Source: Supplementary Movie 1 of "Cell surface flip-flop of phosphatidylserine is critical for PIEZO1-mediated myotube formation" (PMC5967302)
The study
The authors ask which membrane proteins and lipids control how mouse C2C12 myoblasts (mononucleated muscle precursor cells) form multinucleated myotubes in culture. They compare unmodified cells with lines made deficient in single genes by CRISPR/Cas9, and film each during differentiation.

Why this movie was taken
It is the wild-type reference for the films of the gene-deficient lines. Confluent cells were switched to differentiation medium (2% horse serum), and filming began 2 days later, so 00:00 on the clock is about day 2 of differentiation. Single panel, differential interference contrast (DIC), 20× objective in an incubator microscope; no fluorescent marker, so grey levels show relief and edges, not a molecule. One frame per 20 min, 71 frames, printed clock (h:min) from 00:00 to 23:20; made to play at 5 frames/s. Scale bar 50 µm. Mononucleated myoblasts and multinucleated syncytia (myotubes) may both be present; neither is labelled in the frames.

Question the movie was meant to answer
How do wild-type cells and syncytia behave over this period, in their contacts with neighbours, their shape and their size?

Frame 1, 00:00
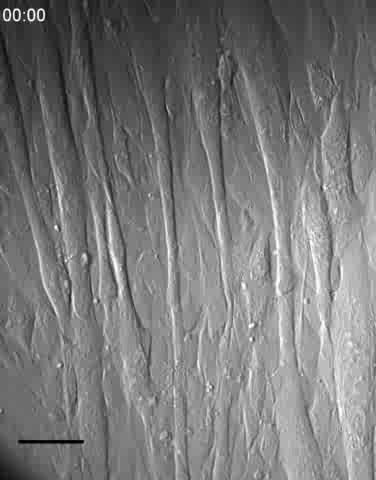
These are C2C12 muscle precursors on their way to becoming fibres. When serum is lowered, myoblasts typically leave the cell cycle, switch on the myogenin programme, elongate, align and adhere to one another. Their plasma membranes then merge, a step known from other work to need the muscle-specific proteins Myomaker, which promotes lipid mixing, and Myomerger (Myomixer), which helps open fusion pores. Cytoplasm and nuclei are pooled, and the resulting myotube can keep growing by fusing with more myoblasts or with other myotubes. This wild-type film sets the normal behaviour of contacts, shape and size against which the gene-deficient lines can be judged.

By day 2 the culture is already well differentiated. Long, nearly parallel cells, roughly 10 to 30 µm wide and some running for hundreds of micrometres, have the dimensions of myotubes, so much fusion has probably already happened, although DIC does not let me count nuclei reliably. Between them lie thin, flat spindle-shaped cells, probably unfused myoblasts and a possible supply of fusion partners. Some broader cells have granular cytoplasm, and a few myotubes taper to tips pressed against neighbours. Those close contacts are where fusion could occur, but touching outlines alone cannot show that membranes have joined.

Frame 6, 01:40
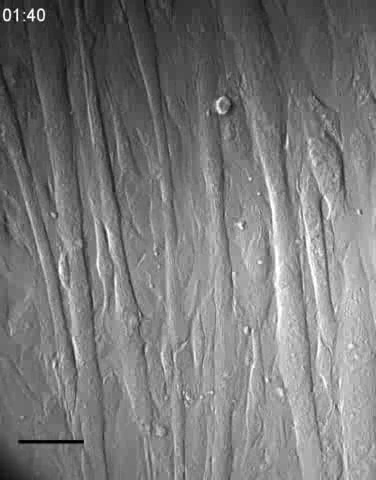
The myotubes are remodelling while individual precursors move along and between them. The large central myotube carried a rounded bulge on its flank at the start; this bulge stayed distinct for about an hour, then the shaft around it widened, to roughly 20 µm rather than 11 by 01:40, until its outer edge ran smoothly past. A rounded outline is still faintly visible on the shaft at that place, so the bulge was overtaken by a swelling myotube rather than seen to merge with it; it may be a nucleus or an overlying cell. Cytoplasm shifting along the tube from its already broad part would explain the widening without fusion. An oval cell beside it also faded in the last 20 min, but a low outline remains, so it has probably flattened.

The granular cell to its right drew in its body and now presses a tapered tip against the neighbouring myotube, probably through actomyosin contraction and renewed adhesion. Farther up, an elongated cell rounded progressively into a sphere about 12 to 15 µm across: detachment, mitosis or early death all remain possible.

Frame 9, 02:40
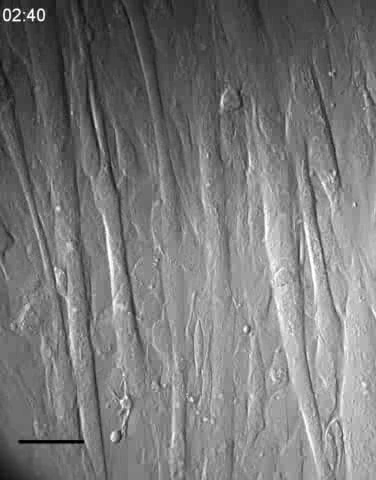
The myotubes are redistributing their contents and attachments. The large central myotube widened to about 24 µm in its upper shaft while thinning lower down, from roughly 20 to 14 µm. That opposite change favours cytoplasm moving along the tube, which weakens fusion as the explanation for its earlier widening. The rounded, nucleus-sized outline still sits on the shaft, where the bulge used to be, as a nucleus or an overlying cell. The oval cell beside this myotube was outlined again at 02:00, so it had flattened, not fused.

The narrow process beside the myotube farther left withdrew its tip by roughly 60 µm within 20 minutes and became a bulge against the shaft. By 02:40 the bulge has drawn up into an elongated body lying alongside, with a clear groove between the two; only at its lower end does it pass into the shaft as a smooth shoulder. Retraction, with renewed adhesion at the shoulder, fits better than fusion.

The rounded cell has grown broader and is flattening, so early death is less likely; it was probably re-adhering, and no daughter pair is visible. Near the lower end of the left myotube, a shrunken, branched cell with a round bleb appeared in the last 20 minutes, probably retracting or dying.

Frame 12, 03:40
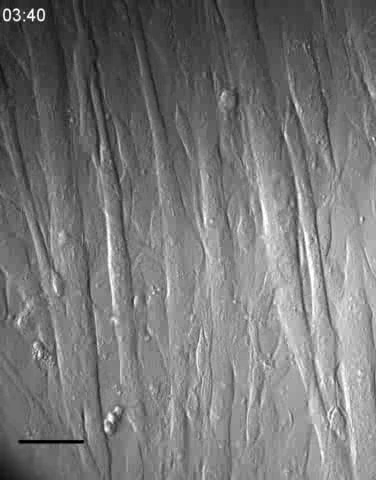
The wild-type myotubes are still changing shape and contacts. The left myotube roughly doubled its lower width, from about 17 to 30 µm, mostly by 03:20, as the boundary on the side facing its narrow neighbour faded. Merging with that neighbour would explain both changes, but so would the myotube flattening and spreading. The neighbour still has a distinct bulbous tip against the shaft, so complete fusion is not shown. The next myotube to its right drew in its flared lower part and became slimmer, probably by actomyosin contraction and release of side attachments. The process that had drawn up beside it is by 03:40 a separate raised strand with its own tip, farther up, so that contact did not end in fusion.

Below it, the branched cell collapsed into a compact two-lobed body within 20 minutes, then became a refractile, beaded cluster. That sequence supports death, probably apoptosis, over retraction alone. A second granular cluster now lies beside the left myotube.

The rounded cell higher up briefly became angular but is round and compact again, so the earlier re-adhesion reading is weakened; its fate remains open.

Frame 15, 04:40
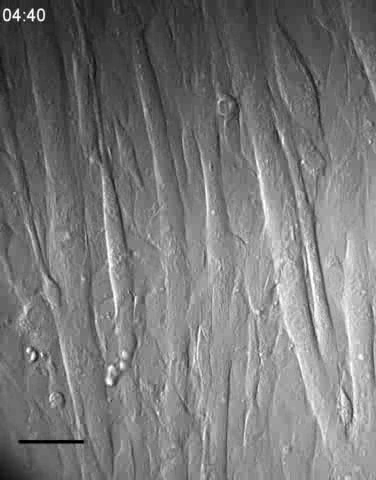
The wild-type myotubes keep redistributing their volume. The large central myotube's lower shaft swelled modestly, from about 19 to 23 µm, and nucleus-sized ovals now show there. Cytoplasm and nuclei shifting along it fit best. An elongated outline on its flank at 04:00 had blended into the shaft by 04:40, so incorporation of a flank cell is possible, but overlap could hide a separate cell.

The slender myotube farther left tapered into a spindle, probably through continued contraction and lost end attachments. The broad left myotube stayed wide while its neighbour's tip remained outlined against it, which weakens fusion as the cause of its widening.

The dead cell's remains are separating into refractile beads, and the second granular cluster condensed similarly, suggesting another death. Near it, a round cell drifted in, probably weakly attached. The older rounded cell near the central myotube persists without visible daughters; toward the upper right, a compact granular cell body appeared in the last 20 minutes, probably by retraction.

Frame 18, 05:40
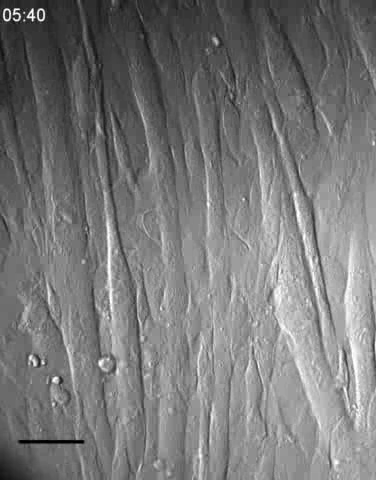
The myotubes are moving volume along their length, and the clearest case is the large central one. Its upper shaft flattens while its lower half swells from about 25 to 35 µm into a body with a tapered upper end, visible from 05:20. Loss of adhesion above and contraction toward the firmer lower end would explain this without fusion. A strip is outlined again along the body's upper flank, so the flank cell that seemed to blend in earlier was probably not incorporated.

The slender myotube reversed its retraction. Its pointed tip lengthened by 05:00 and blended with flat material below by 05:20, leaving a continuous shaft about 20 µm wide by 05:40. Fusion with an underlying flat cell is a candidate, but renewed spreading or overlap would look the same.

The broad left myotube and its narrow neighbour have begun to lose their boundary. It was still a sharp double edge at 05:20; by 05:40 it is ragged over roughly 60 µm, while the neighbour's bulbous tip remains outlined below as a small spindle. This is either the start of side-to-side merger or the neighbour's shaft coming away from its tip.

The long-persisting rounded cell collapsed between 05:00 and 05:20, leaving beads and crumpled threads, which favours death. The earlier dead cell's beads gave way to one rounded body. The compact granular cell at upper right lost its outline by 05:00, probably by re-spreading.

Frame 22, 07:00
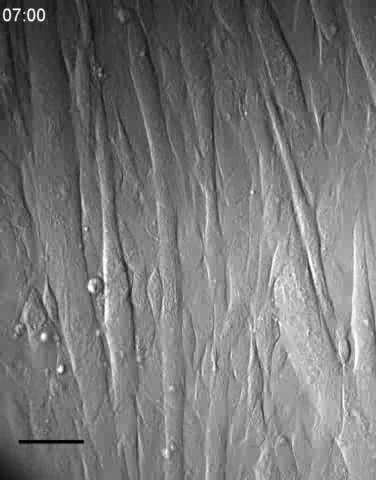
The broad left myotube and its narrow neighbour now give the first real side-to-side fusion candidate. By 06:00 they met in a clean fork: the neighbour's steep shaft ran into the broad myotube's outer flank, and below the fork the shaft was undivided and roughly 35 µm wide, close to the two earlier widths combined. The fork then moved up by at least 35 µm by 07:00. Membrane merger spreading along an existing contact would explain this; zippering by adhesion, or spreading of one tube over the other, would look alike. The neighbour's former tip stays outlined as a spindle on that flank, so it is probably a separate cell.

In the middle of the field, a flat cell drew into a lens about 40 µm long by 06:20 and has stayed pressed to a myotube since. It is probably a myoblast in stable adhesion, but still separate.

The large central myotube's swollen body is spreading and flattening, its flank losing relief, which suggests the earlier contraction was reversible. The rightmost myotube lost visible relief at its lower end, probably by retracting.

The rounded body that replaced the dead cell's beads shifted about 50 µm by 06:00, then lodged between two myotubes, so it was only loosely attached. The round cell that had drifted in beside the second cluster faded, leaving beads.

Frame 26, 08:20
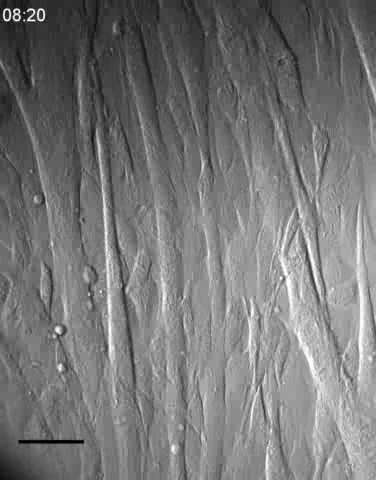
The broad left myotube and its narrow neighbour now share one outer flank. Their fork climbed a further 50 µm or so, mostly by 07:20, and the neighbour's upper shaft runs without a step into a single steep edge. At the same time the joined shaft drew in, narrowing mid-shaft from roughly 40 to 25 µm. Narrowing as one undivided unit is what a fused pair would do under shared actomyosin tension, so it does not count against merger; thin edges left outside the flank, probably retraction fibres or a flat cell, leave spreading or overlap possible.

The large granular myotube also resumed contraction: its flank steepened from 07:20, its body slimmed, and by 08:20 its upper end had partly parted from the adjoining myotube, leaving thin strands, probably retraction fibres.

The lens-shaped cell in mid-field lost its outline by 08:00, so its separation was less lasting than I thought. Its neighbour did not clearly swell, and an angular cell emerged nearby, so displacement or spreading is as plausible as fusion. A smaller oval cell near the rightmost myotube disappeared by 07:20, after which taut processes spanned that gap, favouring stretching.

The lodged round cell became irregular and less refractile after 07:40, with beads beside it: either spreading or dying.

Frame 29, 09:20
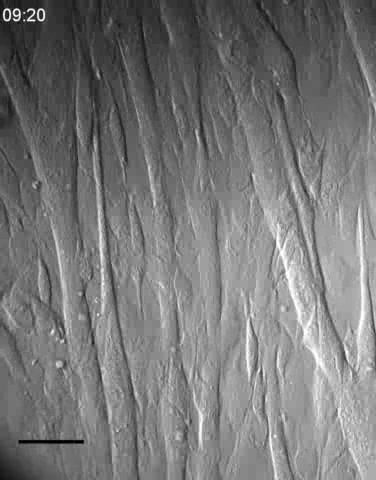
The myotubes are switching between steep, contracted shafts and flat, spread ones, each on its own schedule. The granular myotube's upper end, which I described as parting from its neighbour, had broadened and closed most of that gap by 08:40; its flank now continues into the flat shaft above. Re-spreading explains this, so the separation was only temporary. The slender myotube's lower flank lost its relief mainly after 09:00 as it widened from about 13 to 22 µm toward the broad left myotube, which kept slimming. A boundary still runs between them, so spreading fits better than fusion.

In mid-field, a small spindle outline between a myotube tip and the shaft below persisted to 09:00, then vanished. That shaft is broader and smooth, but it had begun widening earlier, which weakens incorporation as the cause.

The angular cell released the slender myotube and elongated, showing that contact can be reversible. The lodged irregular cell shrank and crumpled by 09:00, now favouring death, while the lower-left refractile remains broke up.

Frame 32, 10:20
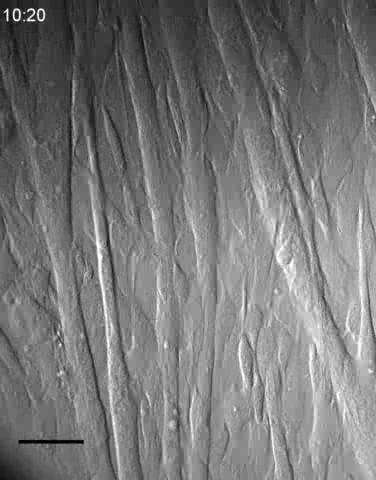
The large granular myotube is relaxing at its lower end and contracting farther up. Its steep flank at 09:20 has flattened below, while the shaft above has gained relief, consistent with contraction or cytoplasm moving along the tube. Crumpled material on that flank at 09:40 became a round, roughly 12 µm body from 10:00. It could be an attached cell, a bulge or a nucleus, and its sharp outline gives no sign of membrane merger.

Lower down, a narrow process formed a fork with this myotube at 10:00, but by 10:20 its upper tip looked separate, again suggesting reversible contact.

The slender myotube narrowed from about 22 to 14 µm in its lower shaft, its flank steepening already by 09:40. This supports the view that it had spread rather than fused with its left neighbour.

In the gap beside the granular myotube, a spindle-shaped cell shortened, broadened and came to touch a narrow neighbour. Both outlines persist, so this is probably adhesion without fusion so far.

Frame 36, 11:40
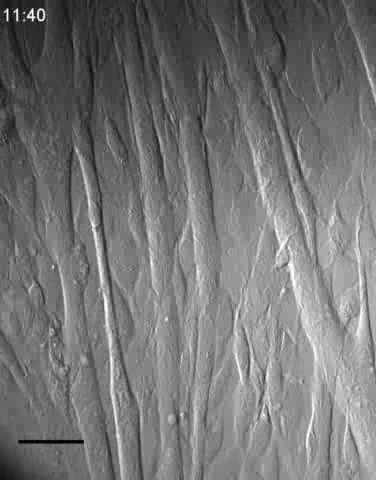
The myotubes are tightening into rounder shafts while smaller cells renew their contacts, still without a clear fusion. The slender myotube's upper end swung against the broad left myotube by 11:00, and its raised tip then withdrew roughly 10 µm to a taper at that border. Contraction with a shift of attachment fits; a faint edge continues above, so a flattened part may remain, and the boundary argues against merger.

In mid-field, a myotube gained relief along both flanks from about 11:00, probably by contracting, while a neighbouring spindle cell sent a thin process up to it by 11:20. The spindle cell in the gap also extended a long process toward the granular myotube.

The round body on the granular myotube became angular, with a strand across the shaft, which favours an overlying cell over a nucleus. A granular cell on the broad left myotube's inner flank now lies flatter against it: adhesion, or at most a fusion candidate.

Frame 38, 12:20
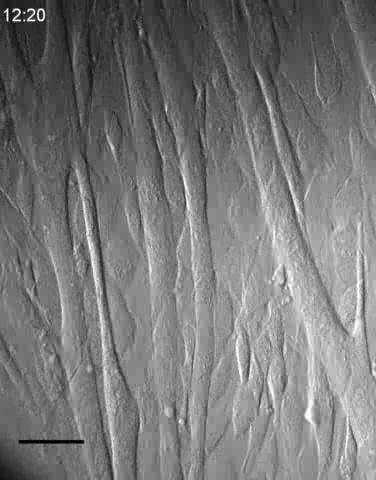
Contraction is now pulling myotube ends back from their neighbours. Along the large granular myotube, a narrow companion withdrew its lower tip by roughly 35 µm in 40 minutes, at a fairly steady pace, while its remaining shaft gained relief. Release of the end attachment and actomyosin shortening explain this better than fusion, which should not leave a receding, outlined tip. The slender myotube's upper tip also retreated another 10 to 15 µm, as its broad lower part extended upward; cytoplasm is probably moving away from the shortening end. The gap opening beside the broad left myotube again argues against merger.

In mid-field, the contracting myotube narrowed from about 18 to 13 µm.

The cell overlying the granular myotube crumpled into beads by 12:00 and slipped toward the shaft's edge, so it is probably dying or detaching. Lower down, a thin process on that side contracted into a refractile knot within the last 20 minutes, with its fate still open.

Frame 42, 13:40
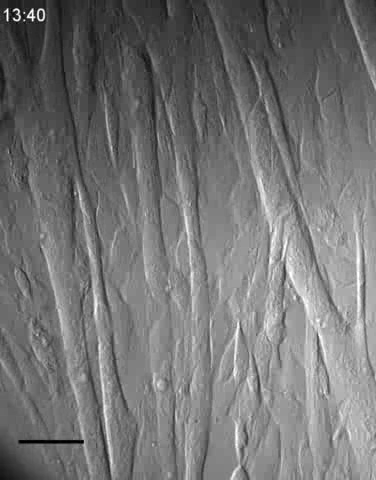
A second spindle cell in the gap has pulled itself onto the large granular myotube, giving a fusion candidate that can be followed closely. The first spindle, which had sent out the long process, stayed where it was; its neighbour, nearer the myotube, moved instead. That neighbour's body advanced roughly 30 µm between 12:40 and 13:00, along a strand leading to the crumpled material on the myotube's flank, then stopped. Traction through that attachment, with release of the tail, would explain this fast step. Its upper part now forms a broad, granular bridge into the shaft, about 10 to 15 µm wide. Cytoplasm may have become continuous there, but an edge still runs along much of the junction and the shaft did not clearly swell, so close adhesion or a strip of myotube splitting away remains possible.

The refractile knot lower down became rounder, then flattened by 13:20, favouring retraction and re-spreading over death. In mid-field, the left of the two myotubes gained relief, and its lower part now ends in a blunt tip above flat material, probably through contraction. The companion's raised lower end withdrew about another 30 µm by 13:00, leaving a flat, narrow tail along the granular myotube, and has held its place since.

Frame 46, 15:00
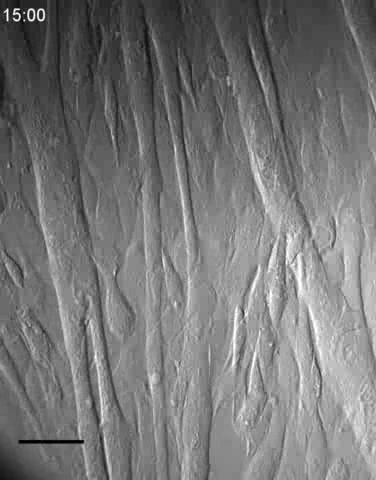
The broad left myotube and its slender neighbour give the clearest side-to-side fusion candidate so far, reversing my reading that this pair stays separate. The slender tube's upper tip held until 14:00 and had dropped slightly by 14:20. The boundary then disappeared over roughly 70 µm by 14:40, leaving a fork lower down. The broad shaft is now about 35 µm wide there, close to the two earlier widths combined, and its outer edge lies roughly where the slender tube's was. Side-to-side merger, with fusion pores expanding along the contact, would explain this; rapid retraction with spreading into the space, or overlap, remains possible.

The granular bridge, by contrast, was probably adhesion: that cell is again a tapered, outlined spindle. A neighbouring cell body bulged at 14:20 and was elongated again by 14:40. Along the other flank of the granular myotube, the companion's raised shaft has flattened upward by another 20 to 25 µm since 14:00, its lower part now level with the myotube.

The large granular myotube's contracted lower end re-spread into a broad, flat shaft containing nucleus-sized ovals. In mid-field, the blunt-ended myotube became a continuous shaft by 14:40, through re-extension or joining material below.

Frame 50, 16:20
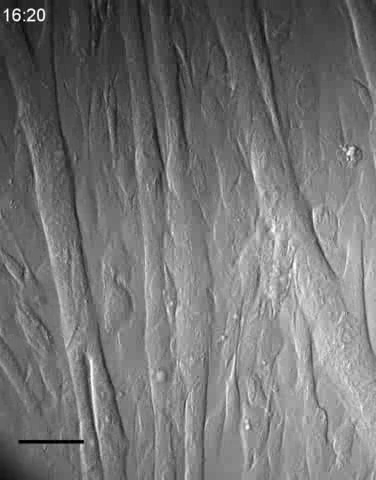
The broad left myotube and its slender neighbour now look more like one branched syncytium, which strengthens the fusion reading. Their junction has advanced toward the lower ends, with the fork about 30 µm lower than at 15:00, while the shared shaft above stays undivided and has slimmed between two steep outer flanks. Extension of the joined region along the contact, followed by contraction as a unit, fits; tight zippering without membrane merger is not excluded.

In mid-field, the right-hand myotube spread to about 30 µm across its middle, while its lower part drew in to a narrow, steep shaft from 16:00. The thin cell between it and its neighbour became narrower and granular, so it is probably being squeezed or overlapped rather than clearly incorporated.

The companion of the granular myotube keeps its steep edges only in its upper part; lower down, one outer edge now bounds both shafts. The spindle cell on the opposite flank thickened by 15:40, then flattened, and its border with the shaft is blurred again; adhesion still explains this. The nearby narrow cells re-spread, and the teardrop cell released its tether to the left myotube. Toward the upper right, a granular cluster appeared by 16:00 and became refractile, either a dying cell or settled debris.

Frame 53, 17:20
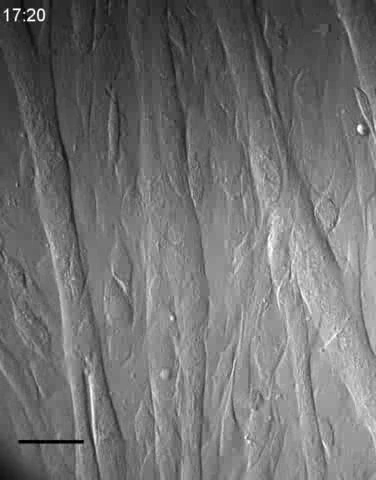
The two mid-field myotubes now give a further side-to-side fusion candidate. Their upper shafts were still separated by a steep boundary at 16:40; it broke up by 17:00 and was gone by 17:20, leaving one flat body about 40 to 48 µm wide, close to their combined widths, with nucleus-sized ovals in it. Membrane merger spreading along an already long contact would explain this. A boundary persists lower down, however, and flattening or overlap could hide the rest.

Beside the large granular myotube, the rough spindle region became a smooth, steep-sided branch by 17:20, apparently continuous with the narrow shaft below. Contraction or cytoplasm moving into it fits; a crease still marks its border with the myotube, so fusion is unproven. On the opposite flank the companion's raised shaft has shortened upward again by some 20 µm, a thin seam marking its former edge. The oval cell there stays outlined, adherent but separate.

The left syncytium's shared shaft remains undivided, and its fork moved down roughly 10 µm, supporting fusion. The refractile cluster at upper right shifted and became one round body, consistent with a loose dying cell or debris.

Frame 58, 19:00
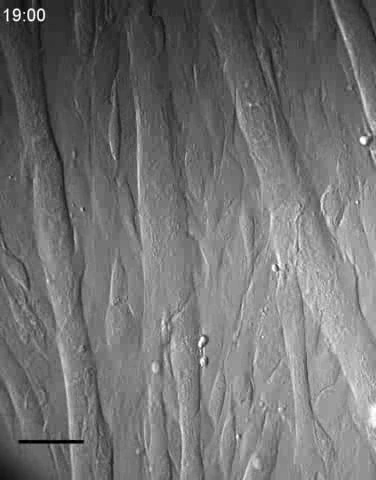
The left syncytium now closes most of its remaining fork, adding to the case for side-to-side fusion. Its cleft was open and steep for more than 80 µm at 17:20, steep over only about 30 µm at 17:40 and a faint seam by 18:00; by 19:00 the visible shaft is about 30 µm wide, with granular creases inside. The contact therefore closed along its length in roughly 40 minutes, while the seam took about another 40 to fade. Zippering by adhesion may have brought the surfaces together quickly, with membrane merger following, but the creases leave close apposition possible.

The mid-field pair stays undivided above and has contracted, its left flank steepening. Lower down, however, a ragged oblique edge appeared at 17:40 and persists across the right branch, while a gap opens between the branches. That weakens my fusion reading: the right shaft may simply end against, or overlap, its neighbour. On its outer flank, crumpled material at 18:00 became linked refractile beads, probably a small dying or detaching cell.

The granular myotube and its companion are now divided only by a thin seam along about 50 µm, a slower candidate for the same kind of merger, though flattening fits as well. The branch on the other side flattened after 18:20, but its crease persists, so fusion there remains unproven.

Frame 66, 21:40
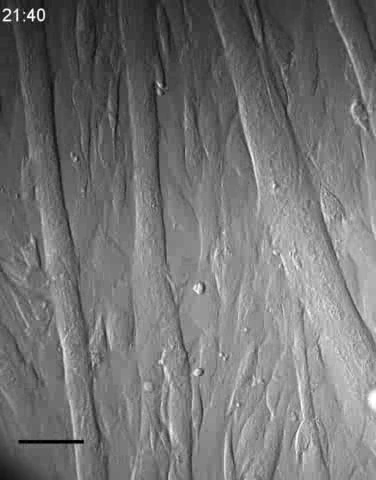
The left side-to-side candidate now looks and contracts like a single syncytium. The left myotube lost its internal creases and slimmed as one shaft between two steep flanks, its lower part narrowing from roughly 30 to 20 µm. Shared cytoplasm under common actomyosin tension would explain this, though it does not prove membrane merger.

The mid-field pair is less convincing. The oblique edge across the right branch faded after 20:20, and its outer flank runs on into the upper shaft, but the branch's raised, granular upper end slipped down by roughly 25 µm after 20:00 and ends above in flat material. A separate tube withdrawing along its neighbour, or contents draining out of a fused branch, would both look like this. The shaft above contracted from about 35 to 22 µm, while the left branch spread flat. The narrow lens in the fork gave way to granular, crumpled material by 21:20, either a trapped cell or folding membrane.

Over much of the granular myotube's length the seam with its companion is no longer visible from 20:20, leaving one broad shaft with a notch only near the top; fusion or flattening could explain that. On the other side its crease largely disappeared as the side branch thinned, consistent with cytoplasm moving into the main shaft. The oval cell remains outlined and unfused. One linked bead drifted away by 21:40, supporting detached cell remains.

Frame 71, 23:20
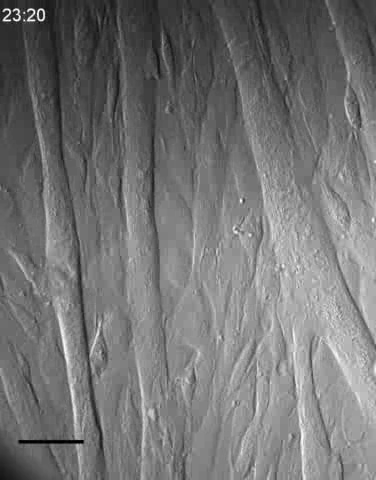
The film ends with the thick shafts still rearranging, and the mid-field pair now looks less securely fused. The steep right branch withdrew toward its lower end, its ragged upper limit probably receding from 22:00 to 23:00, while the flatter left branch remained continuous with the shaft above. Contraction of a separate, overlapping tube would fit; so would its contents draining into shared cytoplasm, so I hold that fusion only as possible.

The large granular myotube and its lower side branch now join smoothly around an open, rounded crotch, as in a branched syncytium. A rounded cell on that branch lost its outline by 22:40 as the branch broadened, through fusion or spreading.

Crumpled material beside the left myotube spread across its shaft from 22:20, and the shaft there widened from roughly 22 to 27 µm. Folds remain, so this is overlap or early incorporation. The teardrop cell nearby and the oval cell on the granular myotube stay outlined despite close contact: adhesion alone has not led to visible fusion.

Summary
C2C12 precursors build myotubes by adhering, aligning and merging plasma membranes. In other work Myomaker is needed for hemifusion, and Myomerger for the step to a full fusion pore (PMC7820291). At 00:00 the culture already held many long, slender, nearly parallel myotubes with probable myoblasts between them. Throughout, shafts widened and slimmed, apparently moving cytoplasm along their length, and ends attached and released. The granular myotube swelled into a contracted body at 05:40 and later spread again. Contacts of small cells and processes mostly reversed, and some small cells rounded or broke into beads, probably dying.

The likeliest fusions were side to side, between long neighbours. The broad left myotube lost its boundary with a narrow neighbour from 05:20, the fork climbing about 145 µm by 08:00. Its boundary with a slender neighbour on the other flank went the same way from 14:20, with the last cleft closing between 17:20 and 18:00. A mid-field pair joined at 17:20, less securely, and the granular myotube and its companion lost their dividing edge gradually between about 14:00 and 20:20. By 23:20 fewer, thicker shafts dominate, one smoothly branched, consistent with growth by fusion between myotubes.

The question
The movie answers partly. Wild-type cells and syncytia keep making and breaking contacts; most contacts never lead to visible fusion. Their shapes alternate between steep, contracted and flat, spread states, often reversing within hours, yet they stay elongated and parallel; in the companion films of CDC50A- and PIEZO1-deficient cells, syncytia have become broad flat sheets by the same clock time. Size rises overall: a line across mid-field crosses about eight raised shafts 6 to 17 µm wide at 00:00, and three of roughly 20, 20 and 40 µm at 23:20. The left pair (14:20–18:00) is the strongest case for growth by side-to-side merger; compare the fork at 16:20 with the single shaft at 19:40. DIC cannot prove that membranes or cytoplasm joined, or count nuclei reliably, and overlap, flattening, contraction after merging and cells shifting through the field also affect width. One field per line cannot show which genes matter.

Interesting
1. Two neighbours lay against the left myotube for hours, then each boundary went in a zipper-like sequence: about 60 µm ragged within 20 minutes after 05:20 and most of the rest by 07:20; about 70 µm at 14:20–14:40 and the last 80 µm or more at 17:20–18:00. Starting the merger may be slow, and spreading it fast. Moderately sure of the timing, less of fusion. Test: differently labelled cytoplasms plus a membrane marker, filmed every minute.

2. Neighbouring myotubes contract and spread on independent schedules, suggesting local control of actomyosin tension and adhesion. Sure of the shape changes, unsure of the cause. Test: calcium and myosin reporters, traction-force imaging, low-dose blebbistatin; ask whether tension precedes boundary loss.

3. An oval cell stayed against the granular myotube, outlined, from about 15:00 to the end. It could be a reserve-type cell, or one lacking fusion competence. Fairly sure that it stayed separate, guessing at its identity. Test: fix after filming and stain for Pax7, myogenin and Myomaker, or follow a myogenin reporter live.

